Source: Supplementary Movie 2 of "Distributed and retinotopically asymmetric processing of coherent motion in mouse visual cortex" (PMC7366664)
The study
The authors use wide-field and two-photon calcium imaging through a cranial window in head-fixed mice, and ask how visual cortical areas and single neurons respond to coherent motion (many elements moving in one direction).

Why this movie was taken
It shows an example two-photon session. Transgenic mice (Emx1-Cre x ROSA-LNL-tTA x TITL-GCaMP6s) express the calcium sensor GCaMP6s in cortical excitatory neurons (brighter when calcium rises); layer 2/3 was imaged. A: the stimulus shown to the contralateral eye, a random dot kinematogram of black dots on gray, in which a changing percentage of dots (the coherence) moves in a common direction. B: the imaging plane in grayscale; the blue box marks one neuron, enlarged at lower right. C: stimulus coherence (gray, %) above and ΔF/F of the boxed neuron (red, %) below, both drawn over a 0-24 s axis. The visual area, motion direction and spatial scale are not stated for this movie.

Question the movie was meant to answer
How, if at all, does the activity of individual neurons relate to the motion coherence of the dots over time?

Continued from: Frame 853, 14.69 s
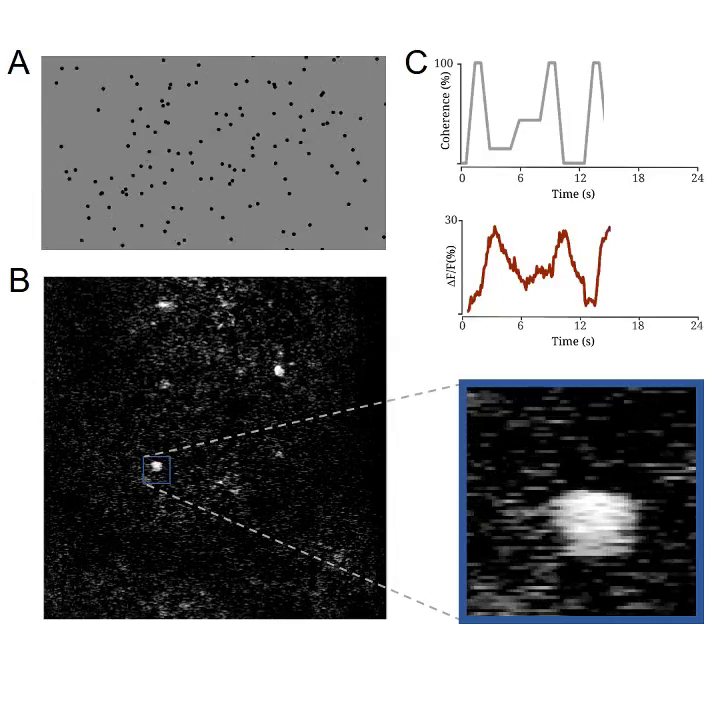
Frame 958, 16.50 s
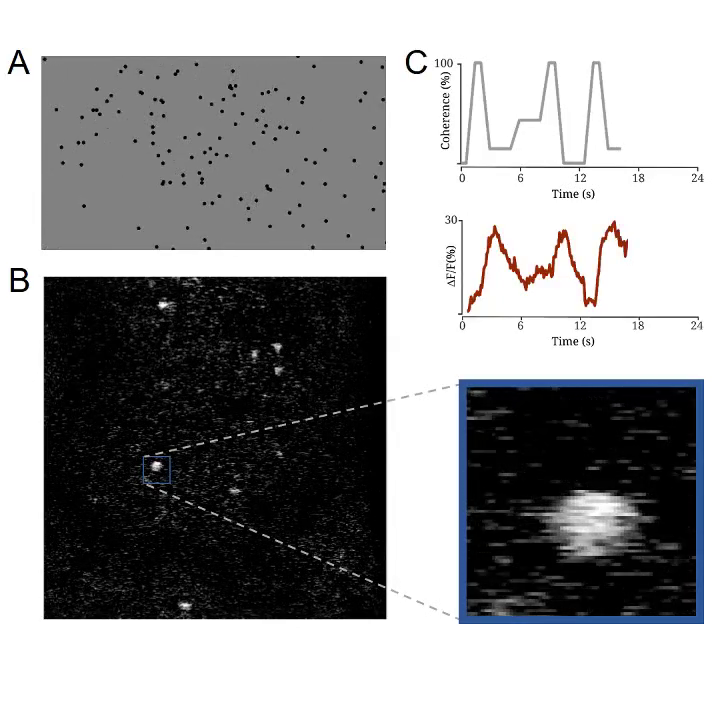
The boxed neuron passes its calcium peak and begins to recover, probably because its firing drops as the dots lose their common direction. Coherence finishes falling to about 15% and holds there. The soma keeps brightening until roughly when that hold begins, then dims progressively. ΔF/F peaks near 29% and slips to about 21-23%, so the signal again follows coherence down late, as calcium extrusion and GCaMP6s unbinding would predict.

This peak is at least as high as the earlier two, further weakening adaptation. The return to 15% also repeats the first descent, with the new motion direction: the decline is so far gentler than after the drop to 0%, consistent with weak coherent motion sustaining some firing, though the trace is noisy and the decay unfinished.

The brightest distant cell fades and diffuse signal weakens, so reduced shared drive or arousal may contribute. Yet a soma just above that cell, silent in every earlier episode, lights up strongly as coherence falls and then loses about half its brightness. A low cell strengthens and two others emerge later, which argues against uniform loss of signal; preference for the new direction, spontaneous firing or a slight depth shift remain possible.

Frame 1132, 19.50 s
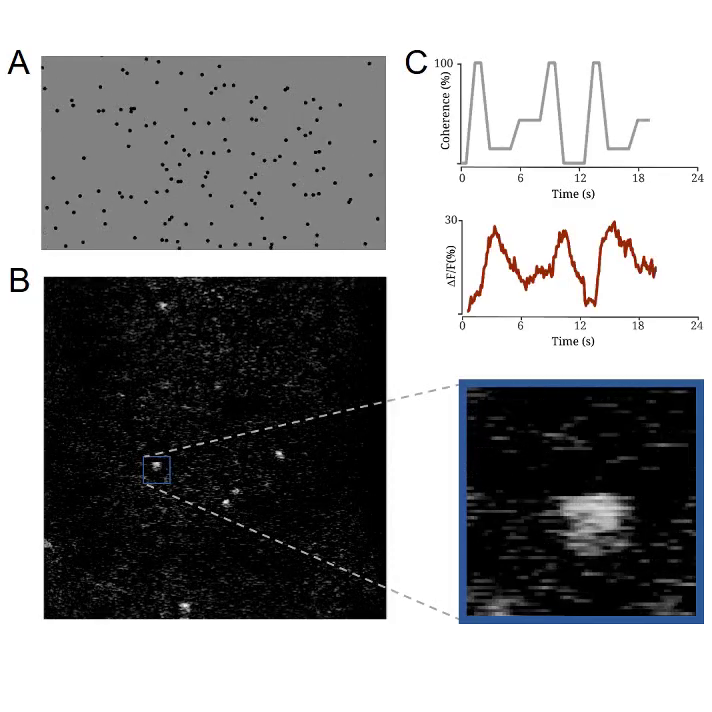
The boxed neuron finishes clearing most of the last burst's calcium, then probably fires modestly again as shared motion partly returns. While coherence stays near 15%, its soma dims and ΔF/F falls from about 22% toward 13%, completing a gradual decay like the first one at this coherence. Coherence then ramps to about 45% and holds. The soma re-brightens during the ramp, but ΔF/F only wavers between about 12 and 17%, ending near 14%.

That level matches the first 45% plateau and lies about halfway to the full-coherence peaks, so a graded response now has a repeat behind it, with motion in a second direction. Residual calcium again contributes, however. The soma dims during this hold, whereas it brightened during the first; the different motion direction, falling drive, adaptation or a slight depth shift could explain that.

Diffuse signal rises and falls with the soma, so neuropil or arousal may contribute to its brightening. Two somata above the box also brighten with this ramp and fade during the hold. Yet the upper cluster fades while a cell level with the box and others below it strengthen, so the active set changes selectively.

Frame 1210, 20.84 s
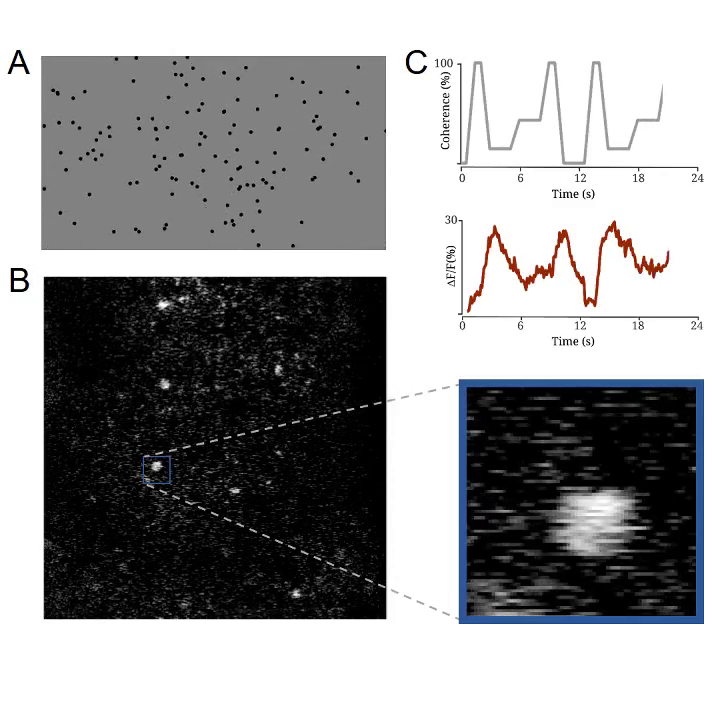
The boxed neuron is probably entering another response as shared motion strengthens. Its soma brightens slightly late in the 45% hold, then more clearly as coherence ramps to nearly 80%, becoming an almost uniformly bright cell body. ΔF/F wavers around 13-16% through the hold, then turns up to about 20% at its tip. That step is steep enough to include noise, but a similar step on the previous 45-to-100% ramp was confirmed by later points. The early brightening could reflect spontaneous firing or rising background, so the ramp need not explain all of it.

The soma above the box also brightens strongly, but it starts early in this interval, while drawn coherence is still held at 45%. The dots begin regaining their shared drift about 0.6 s before the drawn ramp, yet this cell starts even before that, so its recruitment here cannot be credited to the ramp alone. It has nonetheless brightened around each earlier rise in coherence, so coherence-linked drive remains plausible for it. The topmost soma strengthens and two distant cells appear, while the cell level with the box and a low one fade. Differing motion preferences fit this exchange, but diffuse signal also rises, and arousal or a slight depth shift could contribute.

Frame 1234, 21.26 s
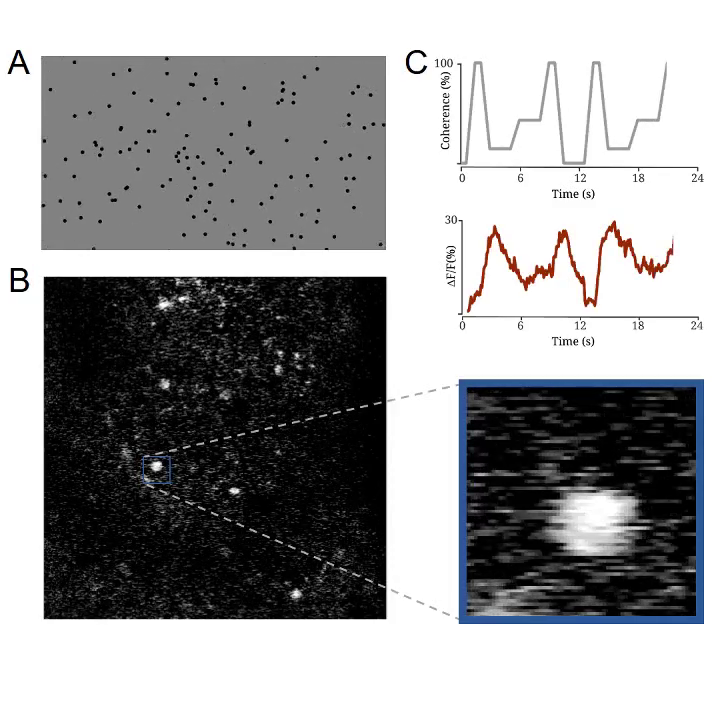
The boxed neuron is probably firing more strongly as coherence completes its climb from about 80% to 100%, so calcium enters faster than it is cleared. Its soma brightens progressively into an almost uniformly bright cell body, and ΔF/F goes from about 20% to 25%. Later points hold near 20%, so the previous upturn was not just noise, though the newest, nearly vertical step still needs confirming. The signal is already close to the 27-29% of earlier full-coherence peaks, making this the fourth strong rise paired with full coherence. It built on calcium left from the 45% hold, which may have given it a head start.

Recruitment broadens too: a cell below and to the right of the box and one far below it continue to strengthen, while a small cluster above and a patch just left of the box emerge. The cell level with the box stays dim and the soma above it stays fairly steady. Shared direction preference or recurrent excitation could explain this, but such widespread brightening, with rising diffuse signal, also leaves arousal or a slight depth shift possible.

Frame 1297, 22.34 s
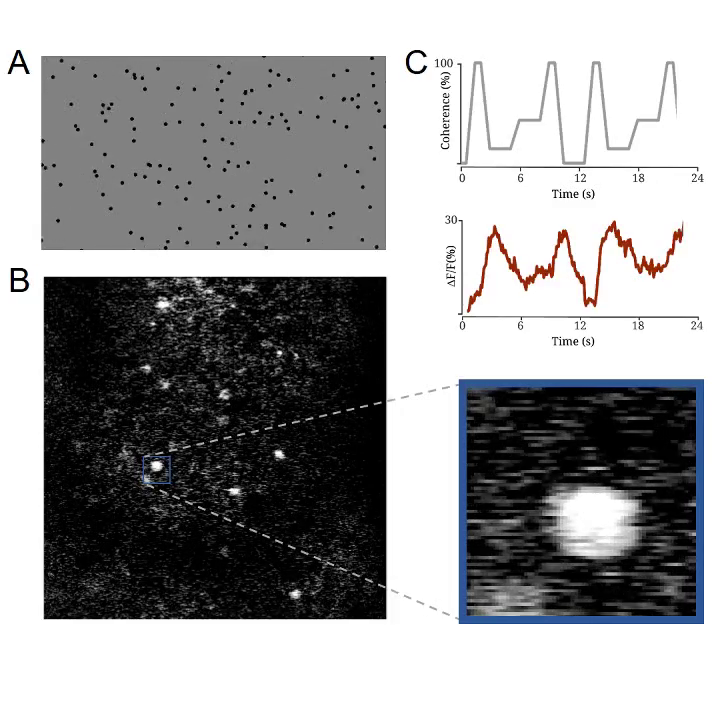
The boxed neuron is probably near the calcium peak of its fourth full-coherence burst, with recent spiking still supplying at least as much calcium as it clears. Coherence holds at 100%, then falls to about 50%, yet the soma keeps brightening into an evenly bright cell body. ΔF/F settles around 25-26%, confirming the last step, and its newest point reaches about 29%, though that jump may include noise. As before, GCaMP6s integration probably carries the signal past the stimulus. All four responses now peak near 27-29% despite different starting levels, so coherence seems to predict the peak better than residual calcium does, although saturation of firing or sensor could also flatten it.

A soma to the right of the box lights up late in the hold and strengthens as coherence falls, while one above and left of the box emerges and the small upper-right cluster fades. The lowest cell persists. This selective exchange fits differing motion preferences or delays, but diffuse signal also rises, so arousal, neuropil or a slight depth shift could contribute.

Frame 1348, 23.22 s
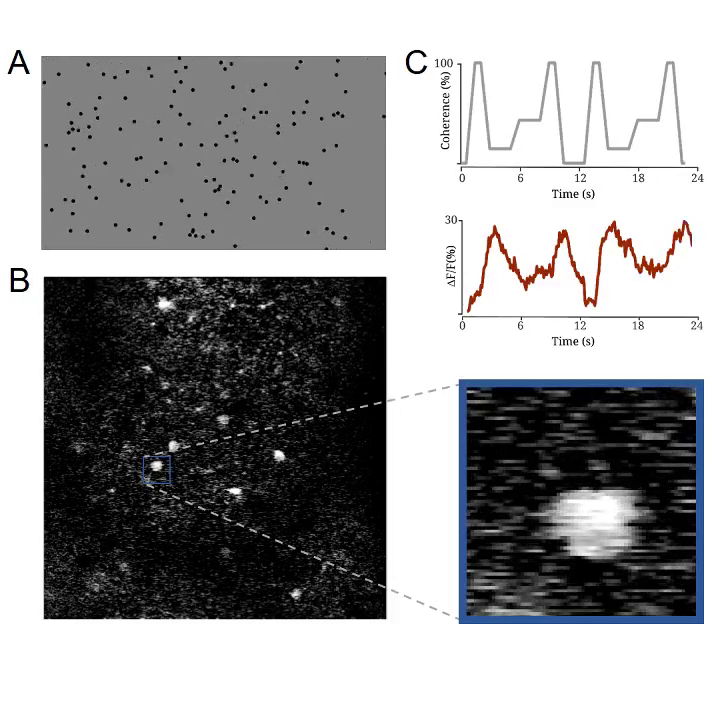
The boxed neuron has probably passed the peak of its fourth full-coherence burst and is clearing calcium as the last shared motion disappears. Coherence finishes its fall from about 50% to 0 and has just begun to hold there. ΔF/F confirms the previous upward jump by peaking near 30%, then drops to about 22%; the soma stays bright through the fall and only late becomes duller and less even. This again looks like stored calcium and slow GCaMP6s unbinding outlasting the drive. The early decline resembles the earlier steep one to 0%, which would fit firing that stops without weak coherent motion, but it is too short and noisy to measure a rate.

A neighbour just above the box lights up progressively as coherence vanishes, while a soma farther above fades and another below that one emerges. The cell level with the box and the topmost one persist. The neighbour could be responding late, preferring incoherent motion or firing spontaneously; a slight depth shift also remains possible.

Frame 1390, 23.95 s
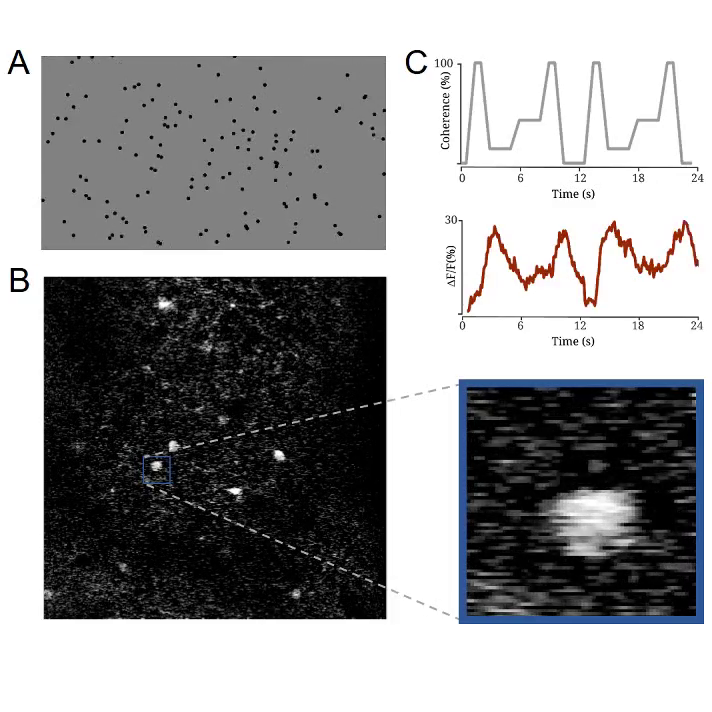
The boxed neuron is probably firing little, so it clears calcium from its fourth full-coherence burst as GCaMP6s unbinds. With coherence at 0 and the dots still present, its soma dims steadily and loses its even fill, especially in its lower part, while ΔF/F falls from about 22% to 16%. The signal has nearly halved from its 30% peak in roughly 1.3 s on the trace. That resembles the other fall to 0% and is faster than the declines at 15%, supporting residual firing to weak coherent motion. Recovery is unfinished, so baseline is not reached.

The neighbour just above the box and the cell to its right stay bright, while a soma farther above and the lowest cell fade, so the dimming is not uniform, though weaker diffuse signal leaves room for falling arousal.

Overall, this neuron's calcium follows coherence as a delayed, probably graded signal, but one example cannot separate tuning from every shared influence.

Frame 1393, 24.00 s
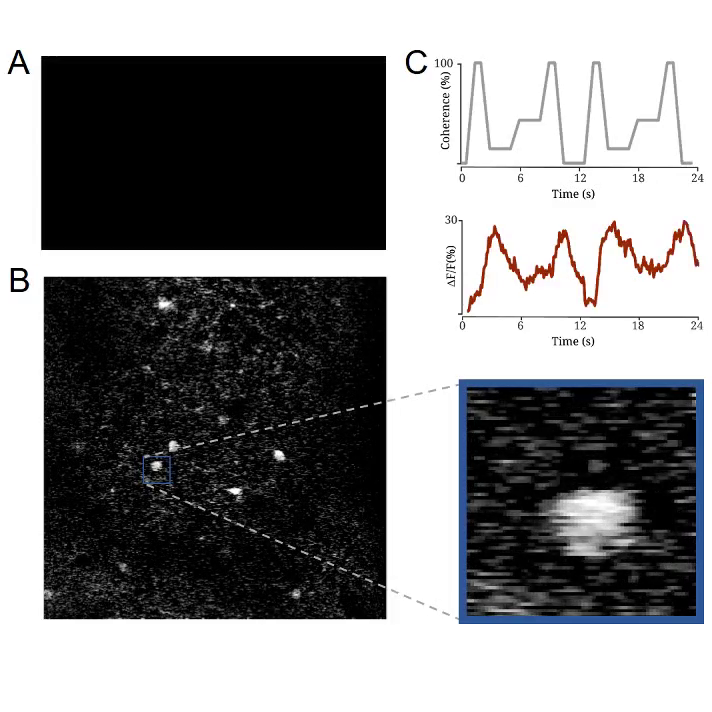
The boxed neuron and its neighbours cannot be followed in these last few hundredths of a second, because the imaging panel has stopped updating. The soma's uneven fill and the bright cells just above the box and to its right are therefore a held image rather than steady activity; ΔF/F stays near 16%. The dots disappear as their panel goes black, but this is probably the end of the stimulus clip, so it says nothing about what the cell does without dots.

This ending comes after a second coherence sequence of about 12 s, with the same levels in the same order but a shared drift about 90° from the first, which supports the earlier guess of two joined trials. The neuron's rises and falls recur in both, so chance spontaneous firing is a less likely explanation, and the coupling to coherence is not confined to one motion direction. Because coherence levels follow the same order each time, however, grading, stimulus history and slow calcium clearance remain partly entangled, and the final recovery to baseline is not seen.

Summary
Excitatory neurons in layer 2/3 of visual cortex turn visual and recurrent input into spikes. Calcium enters with each spike, GCaMP6s binds it and the soma brightens, so fluorescence is a smoothed, delayed proxy for firing. The boxed neuron began near its noise floor with little coherent motion (0.00 s) and brightened as coherence reached 100% (1.40-1.81 s). Its ΔF/F peaked near 28%, then declined as coherence fell to 15% (3.67-4.34 s). At 45% coherence, ΔF/F settled around 12-15% (6.78-7.81 s). A second full-coherence ramp took it to about 27%, and it dimmed after the fall to 0% (10.50-11.64 s). The coherence sequence then repeated with the dots drifting obliquely downward instead of upward, about 90° away. Peaks reached 29-30% (16.50 and 23.22 s), with a 45% plateau near 14% (19.50 s) and a final, unfinished decline. A dot reset, the changed direction and an abrupt ΔF/F drop (11.64-13.09 s) suggest two joined trials. Other neurons brightened and faded on different schedules, but diffuse signal across the field also rose and fell with coherence, after a delay.

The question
Partly. The boxed neuron's calcium follows coherence with a delay: all four full-coherence episodes bring ΔF/F to 27-30%, and both 45% holds sit about halfway (1.81-3.67, 7.81-10.50, 14.69-16.50 and 19.50-23.22 s). This holds for two motion directions about 90° apart. Dots that keep moving at 0% coherence do not hold the signal up (10.50-11.64 s), so dots alone are not enough. The response is probably graded, but the fixed order of levels mixes grading with residual calcium and stimulus history. Latency cannot be measured: the drawn coherence trails the displayed dots by about 0.6 s, the traces have different endpoints and the image appears averaged over about a second. Other cells' mixed timing means this neuron need not be typical, and because diffuse signal shares its rhythm, neuropil, arousal or depth shifts could contribute.

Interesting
1. ΔF/F roughly halves in 1-1.3 s after coherence falls to 0% (10.50-11.02 and 23.22-23.95 s), but takes about 2 s or more after both falls to 15% (3.67-4.34 and 16.50-19.50 s). Weak coherence may sustain firing; burst length could also matter. Moderate confidence. Test: drop from matched peaks to randomised levels while recording spikes.

2. A neighbour just above the box brightens as coherence falls from its last maximum (22.34-23.22 s) but is not evident after the earlier fall to 0% (11.64 s), which ended motion in the other direction. It could be a delayed response to the second direction, prefer incoherent motion, respond at motion offset, or fire spontaneously. Low confidence. Test: many repeats across directions, with pupil, running and depth monitoring.

3. Full-coherence peaks are similar although the motion direction turns by about 90° between sequences and starting ΔF/F ranges from near 0 to about 15%. The cell may be broadly tuned or prefer a direction between the two, its firing or the sensor may saturate, or a shared signal may drive it. Moderate confidence in the pattern, low in the cause. Test: full direction tuning at several coherences, with longer holds and cell-attached recording.

